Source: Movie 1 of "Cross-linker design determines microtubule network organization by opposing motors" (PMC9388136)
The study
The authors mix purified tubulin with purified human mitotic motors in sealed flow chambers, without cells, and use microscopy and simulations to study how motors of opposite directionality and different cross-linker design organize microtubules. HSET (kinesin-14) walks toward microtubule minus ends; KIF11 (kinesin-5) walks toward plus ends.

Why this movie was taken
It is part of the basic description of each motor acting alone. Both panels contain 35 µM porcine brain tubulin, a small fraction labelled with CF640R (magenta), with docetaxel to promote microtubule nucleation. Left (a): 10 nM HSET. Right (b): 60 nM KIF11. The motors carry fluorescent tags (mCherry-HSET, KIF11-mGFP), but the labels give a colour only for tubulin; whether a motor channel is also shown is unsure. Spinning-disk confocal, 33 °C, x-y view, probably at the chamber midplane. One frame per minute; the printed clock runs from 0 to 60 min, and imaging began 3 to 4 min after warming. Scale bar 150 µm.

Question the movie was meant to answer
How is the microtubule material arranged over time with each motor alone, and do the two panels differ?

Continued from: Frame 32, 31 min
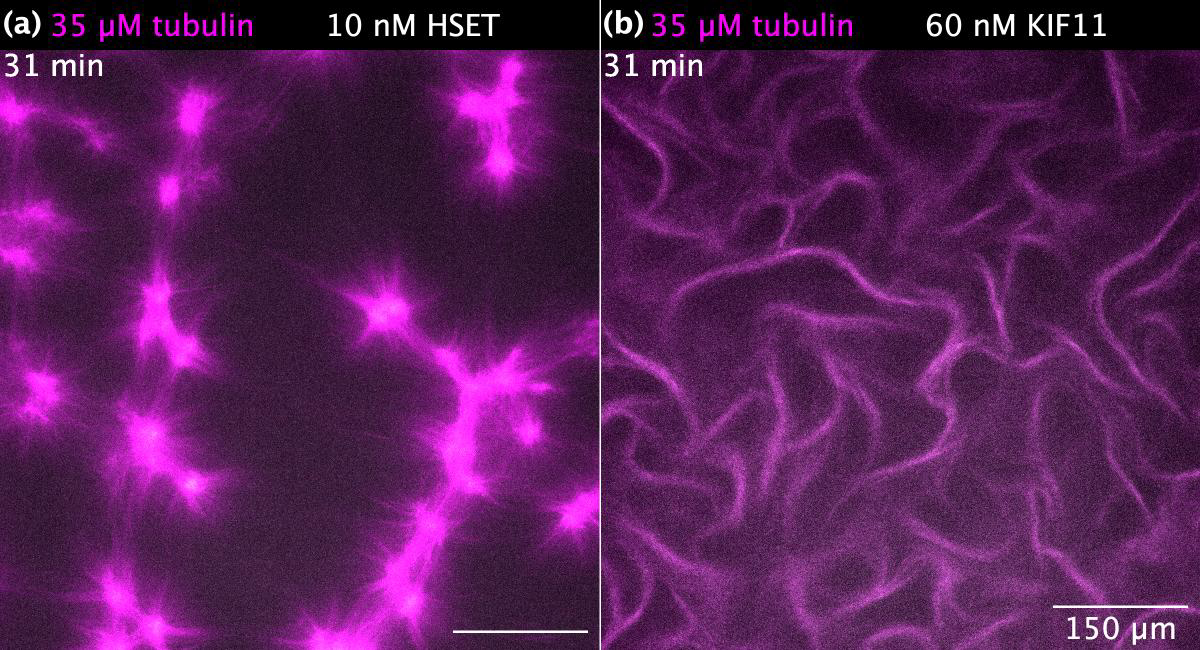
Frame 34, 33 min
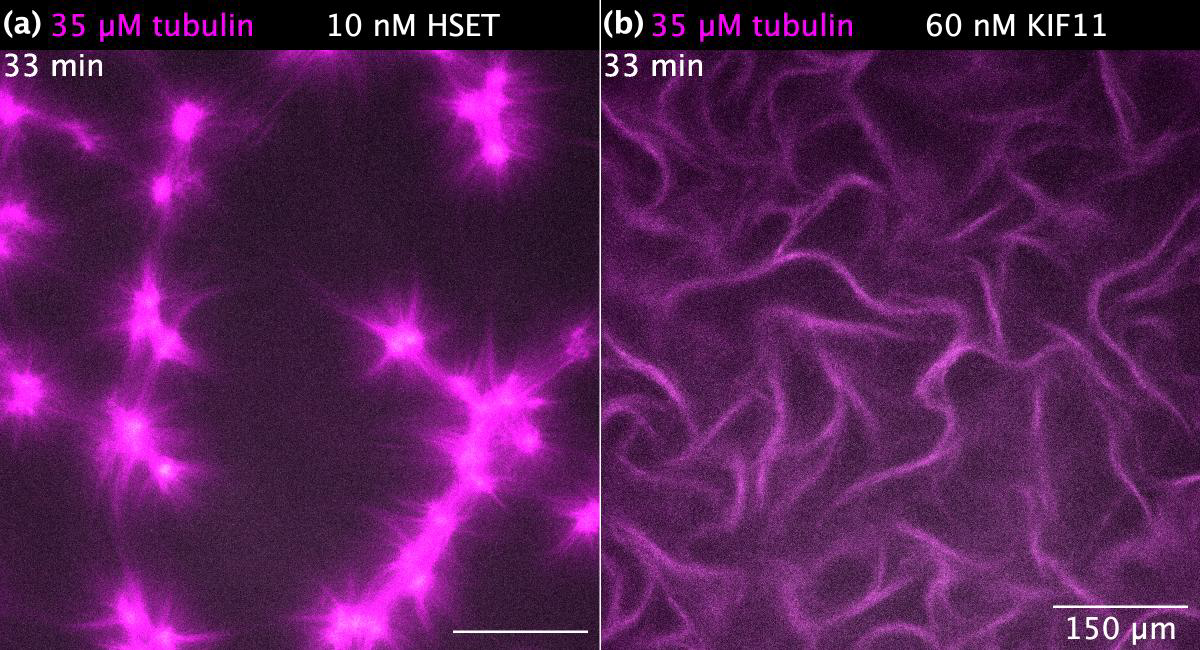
With HSET, the branched microtubule cord now contracts from both ends toward its middle. Until now most of it travelled one way, but the aster beyond the dense node turns back along the cord and moves 10 to 15 µm toward the middle. Material at the far end follows by a further 30 µm or so, while the star-shaped body and branch point still come in from the opposite side. Branch point to node shortens from about 70 to 55 µm, and node to aster from about 90 to 75 µm. This convergence rules out uniform flow and fits HSET sliding filaments all along the cord, with the ends moving fastest. The motor signal grows brighter in a row of separate nodes, so each may be a local gathering centre drawn toward the next. A small side aster is also drawn up against the cord.

Across the clearing, the formerly ring-shaped group retreats another 15–25 µm. Its link to the asters below lengthens and thins, probably being stretched between competing domains.

With KIF11, the largest arch opens and its outer limb fades, through unbending or tilting out of focus, but bundles still do not gather.

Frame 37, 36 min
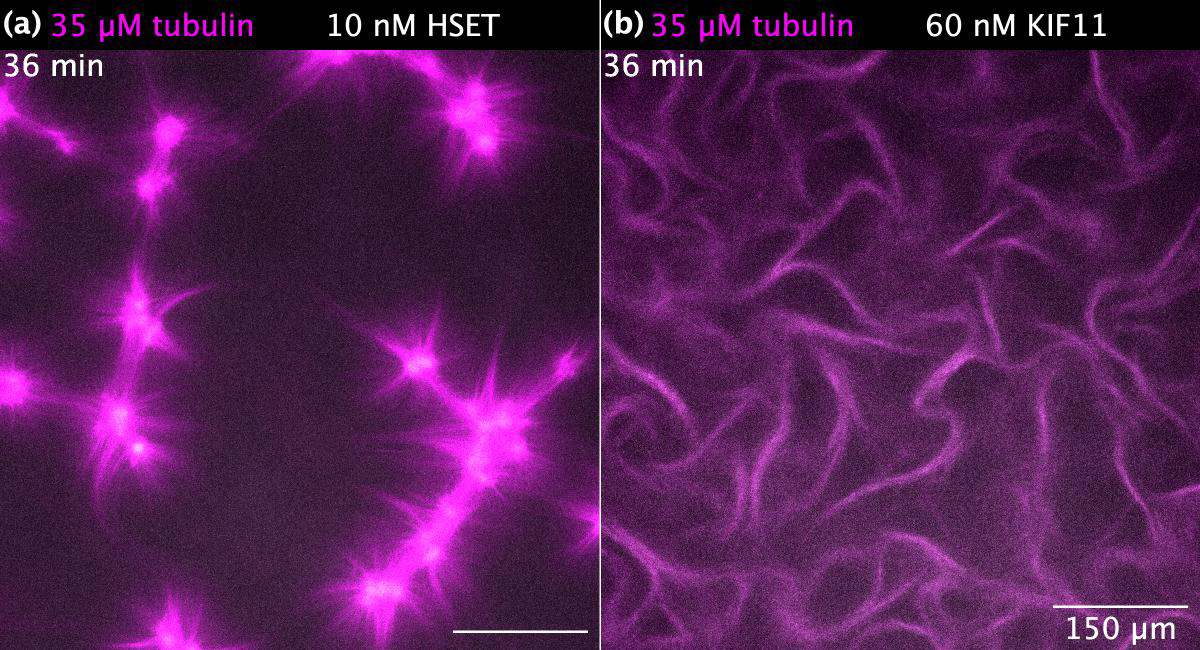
With HSET, the branched microtubule cord now contracts from all its arms onto one hub. Over three minutes the star-shaped body moves inward by almost 30 µm, the side arm opposite it by about 25 µm and the far end by about 45 µm, while the hub shifts less. The span from star-shaped body to far end falls from roughly 320 to 260 µm. Three directions of convergence make flow an even poorer explanation and fit HSET sliding overlaps along every arm, with displacements adding up toward the tips.

Across the clearing, the retreating group also compacts, and its small satellite aster is pulled in. Its stretched link to the asters below no longer resolves, leaving a curved tail, while those asters move away: the weak connection has probably ruptured, though it could lie out of focus.

With KIF11, bundles reshape without gathering. The long wavy central bundle loses part of its continuous outline while a neighbouring upright one becomes clearer, through sliding, bending or tilting.

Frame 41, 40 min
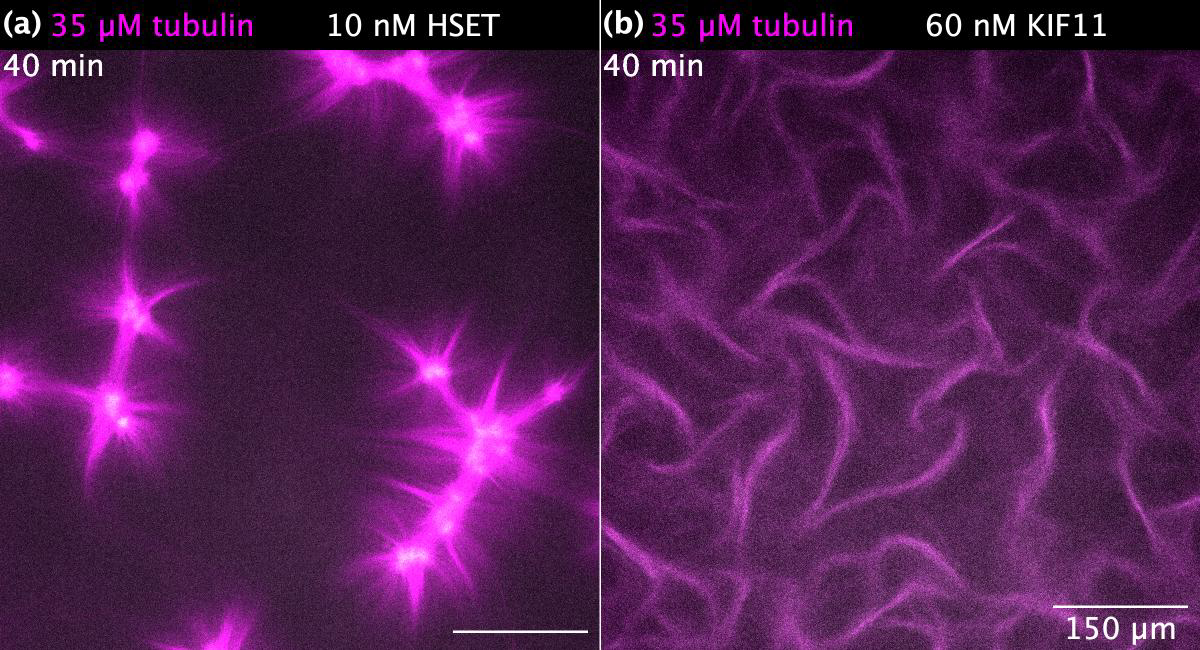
With HSET, the microtubule cord keeps contracting onto its hub. The span from star-shaped body to far end falls from about 260 to 210 µm in four minutes, roughly 12 µm/min against about 20 before. As a fraction of its length the cord still shortens by 5 to 6% per minute, against about 7%, so most of the slowing is what a shorter chain with fewer sliding overlaps in series should show. Tubulin blends into one dense axis, but the HSET signal stays in separate groups at the star-shaped body, the hub, the middle of the cord and the far end, with much weaker signal between. These are probably individual aster cores, each holding its own minus ends while the filaments between them are reeled in.

Across the clearing, contraction is now local: the upper aster pair closes from about 65 to 45 µm and the two lobes of the lower aster from about 40 to 25 µm, while the link between these groups keeps its length, about 150 µm, and narrows to a thin strand. Another faint strand reaches toward the upper asters, so the domains remain weakly joined, probably by too few filaments to pull them together.

With KIF11, bundles still reshape without gathering. The central S-shaped bundle separates into a hook and an arc, through sliding, breakage or tilting out of focus.

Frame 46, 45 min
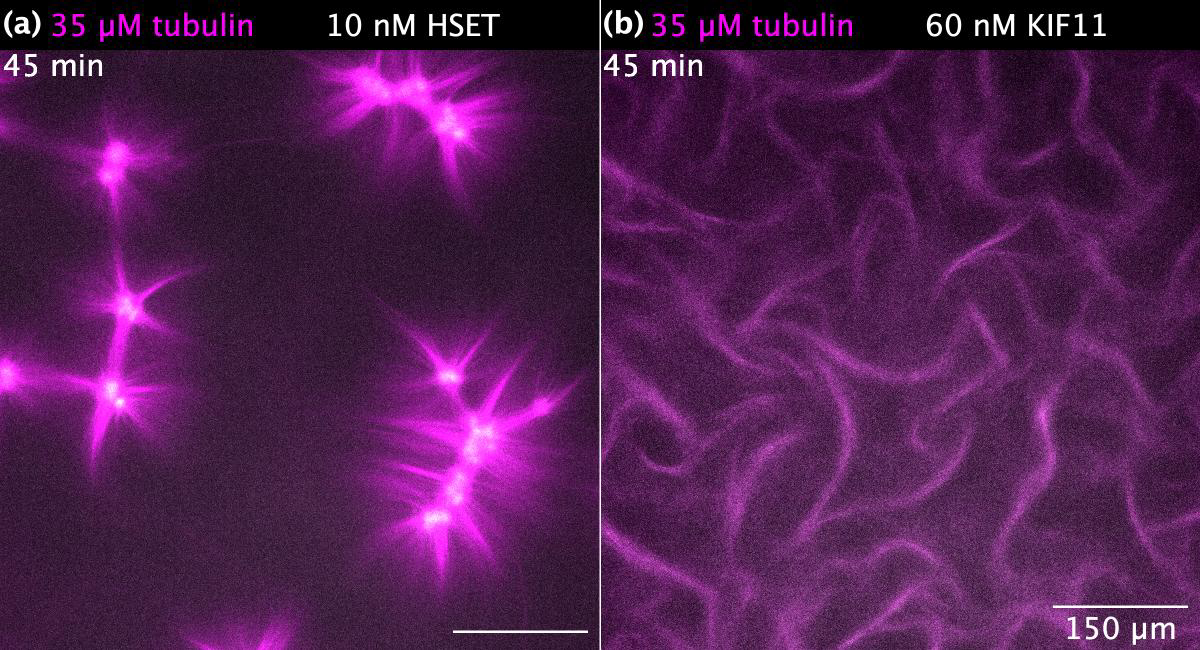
With HSET, the microtubule cord keeps contracting onto its hub along every arm. The hub's distance to the star-shaped body falls from about 105 to 75 µm, to the far end from 150 to 110, and to the side arm from 100 to 75. The end-to-end span drops from about 210 to 160 µm, still close to 5% per minute as in the previous interval, so the sliding shows no sign of stalling.

Across the clearing, the upper aster pair closes from about 45 to 25 µm while shifting outward toward a strand leaving the field; its two HSET centres remain distinct. Its link to the lower asters stays about 150 µm long and thin, and the motor signal along it is barely above background, whereas the thicker strand between the two lower asters carries clearly more. This favours too few motors and overlaps in the link, though balanced pulling remains possible. In all the asters HSET is concentrated in compact cores with microtubule fringes outside, as expected if minus ends cluster centrally.

With KIF11, bundles bow and curl further, one hook nearly closing into a loop, but none gathers into a focus, and the KIF11 signal stays spread along them.

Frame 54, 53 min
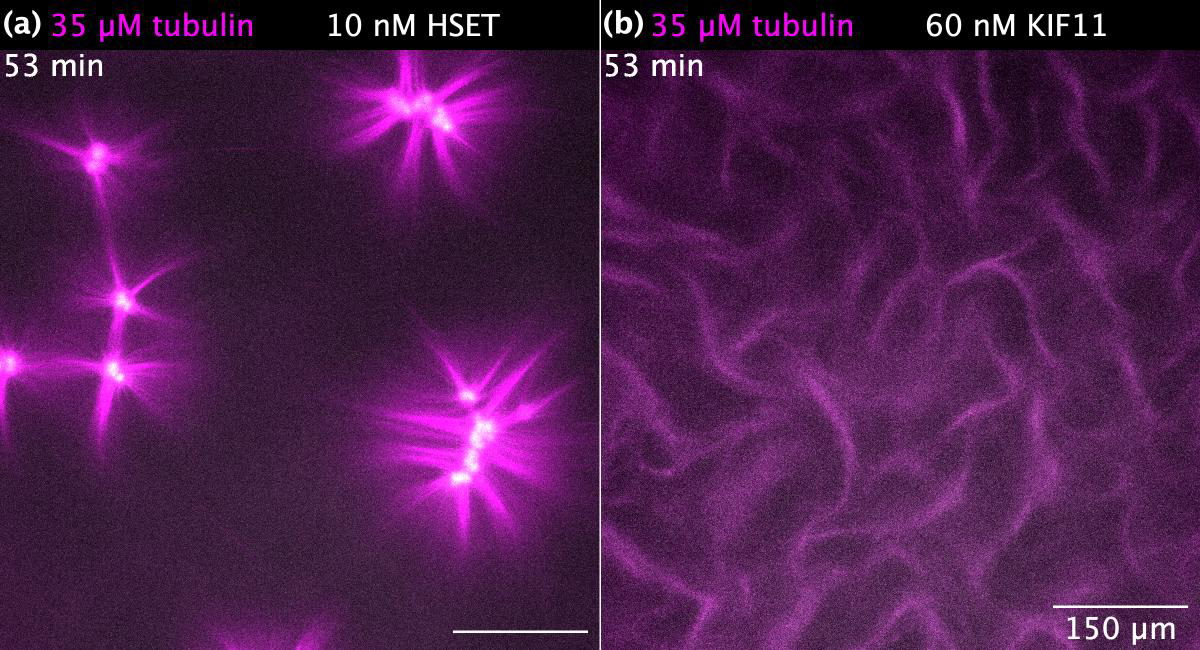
With HSET, the microtubule cord keeps closing onto its hub and now looks like one elongated aster. Over eight minutes, the star-shaped body's distance to the hub falls from about 70 to 40 µm, the far end's from 110 to 60 and the side arm's from 70 to 50. The end-to-end span shrinks from about 160 to 95 µm, a fractional rate no slower than before, so overlaps still slide. The bright centres are where the HSET signal keeps building up: several stand in a row along the core, with microtubules fanning outward, as expected if each holds clustered minus ends. The neighbouring aster chain likewise compacts from about 95 to 55 µm.

Across the clearing, the two lower asters close from about 95 to 80 µm. The upper pair shifts outward by roughly 20 µm, but its thin link stays near 160 µm and still carries almost no HSET signal, probably with too little motor-bound overlap to contract.

With KIF11, two central segments give way to a broad arch, while many other bundles fade and broaden. Tubulin and KIF11 lose contrast together, by about 15%, while mean tubulin signal barely falls, so bleaching is not the main reason. The bundles are splaying and loosening, or moving out of the focal plane. None gathers into a focus.

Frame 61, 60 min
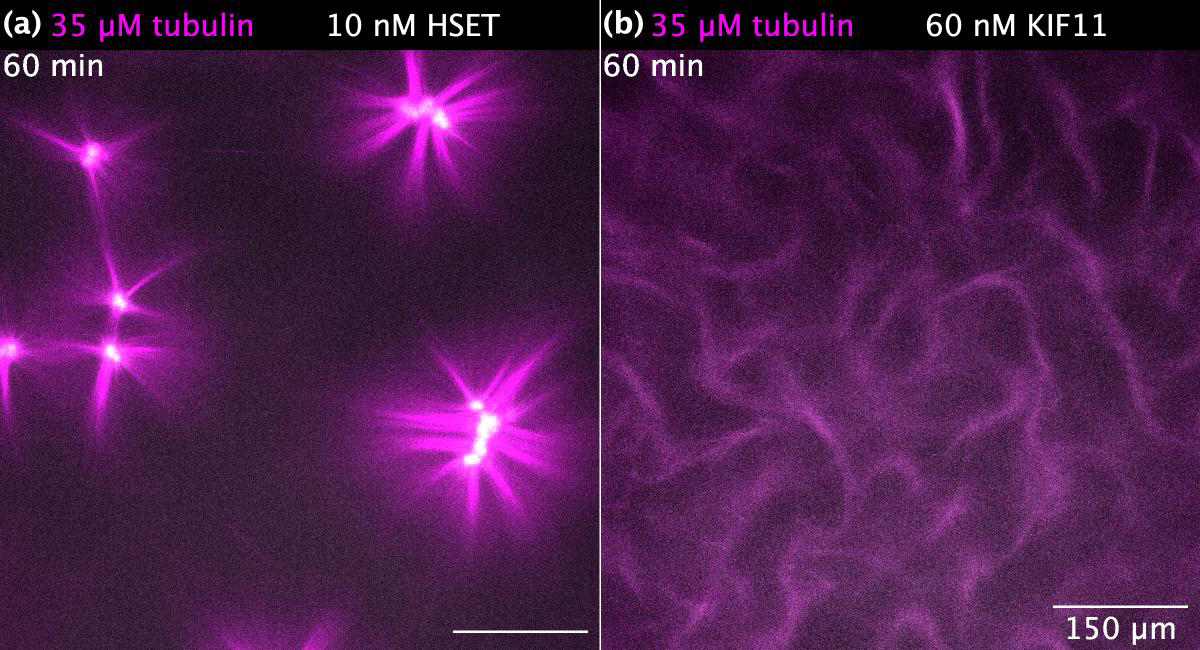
With HSET, microtubules keep condensing inside well-connected asters while weakly joined asters stay apart. The former cord shortens from about 95 to 60 µm between its outer centres, a fractional rate no slower than before, so HSET-driven sliding has not visibly stalled. Its HSET centres brighten and crowd into a nearly continuous row, yet do not collapse to a point. The neighbouring aster chain compacts from about 55 to 35 µm. Across the clearing, the lower two asters close from about 80 to 55 µm, mainly because the lower one moves; the aster beside it follows at nearly constant spacing, probably towed through shared filaments. The long thin link to the upper aster still holds near 165 µm.

With KIF11, bundles remain distributed but keep losing contrast. One long bundle becomes more continuous and a small arch emerges as other segments blur, through loosening, splaying or movement out of focus.

Over the hour, HSET alone therefore gathers microtubules into separate asters with the motor at their cores and emptied surroundings, whereas KIF11 alone leaves a network of long, curved bundles with the motor spread along them. This fits end-clustering versus antiparallel sliding, but motor concentrations differ sixfold and filament polarity is only inferred.

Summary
Purified tubulin polymerizes with docetaxel, and each motor type organizes the microtubules by cross-linking and, presumably, sliding them. A second displayed channel most likely shows the tagged motor. With HSET, tubulin looks uniform at 0 min, gathers into weak foci from about 3 min and diffuse patches by about 12 min, and tightens into asters from about 18 min. HSET becomes visible in the foci from about 20 min and builds up in their cores until 60 min. From about 24 min, connected asters contract together while their surroundings empty. A branched cord shortens from about 260 µm at 36 min to 60 µm at 60 min, leaving separate asters with dense, HSET-rich cores and outward rays. HSET probably walks toward minus ends while its tail holds neighbouring filaments, gathering those ends centrally.

With KIF11, early clusters seen mainly in the motor signal disperse within about 4 min. Curved microtubule bundles emerge at 5 to 8 min, reach roughly 100 µm by 16 min, then bend, curl and rearrange without gathering into foci. KIF11 lies along the bundles. From about 36 min the bundles lose contrast and broaden. Paired plus-end-directed heads probably zipper filaments together and slide antiparallel ones apart, buckling the bundles. Polarity and individual sliding events were never seen.

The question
The movie answers the descriptive question clearly: the two panels differ. HSET alone turns nearly uniform material into separate asters with depleted spaces between them, some still joined by thin links. KIF11 alone forms a distributed network of long, curved bundles. Compare 0, 24, 36 and 60 min: HSET and microtubules concentrate together, with the motor at the cores, whereas KIF11 and microtubules stay spread throughout.

The movie only partly addresses why. Motor concentration differs sixfold, each condition is one field without a motor-free control, and polarity is unmarked. A companion movie with the same tubulin and only 5 nM KIF11 stays almost featureless for an hour, so polymerization alone is unlikely to make these bundles. In earlier work with differently nucleated microtubules, HSET made asters or contractile networks from 3 to 400 nM, and KIF11 made either bundles or asters depending on the tubulin and motor concentrations (PMC6198040). Directionality alone therefore does not set the outcome.

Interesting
First, the HSET cord shortens by a roughly constant fraction, about 5 to 7% per minute from 36 to 60 min, with its tips moving fastest and HSET in separate nodes along it. This suggests many contractions acting in series. I am fairly confident of the trend, less of the mechanism. Tracking photobleached marks along cords at several HSET concentrations would test it.

Second, HSET-rich centres remain distinct within the largest aster at 60 min, and one link stays near 150 to 165 µm from 40 min while nearby asters close. That link shows HSET barely above background, while a closing strand beside it shows clearly more, though it also holds more microtubules. Merging may need enough overlap containing HSET, or opposing pulls may balance. Confidence is moderate for the pattern, low for the cause. Laser-cutting links and measuring HSET per microtubule in them would separate these explanations.

Third, KIF11 clusters disperse before microtubule bundles form. Filament growth may lower the motor-to-microtubule ratio and spread the motor along the lattice, in line with earlier work in which more tubulin and less KIF11 favoured bundles (PMC6198040). The motor redistribution is clear, but this cause is a guess. Varying KIF11 and tubulin independently, and adding KIF11 to preformed stabilized microtubules with and without ATP, would test it.

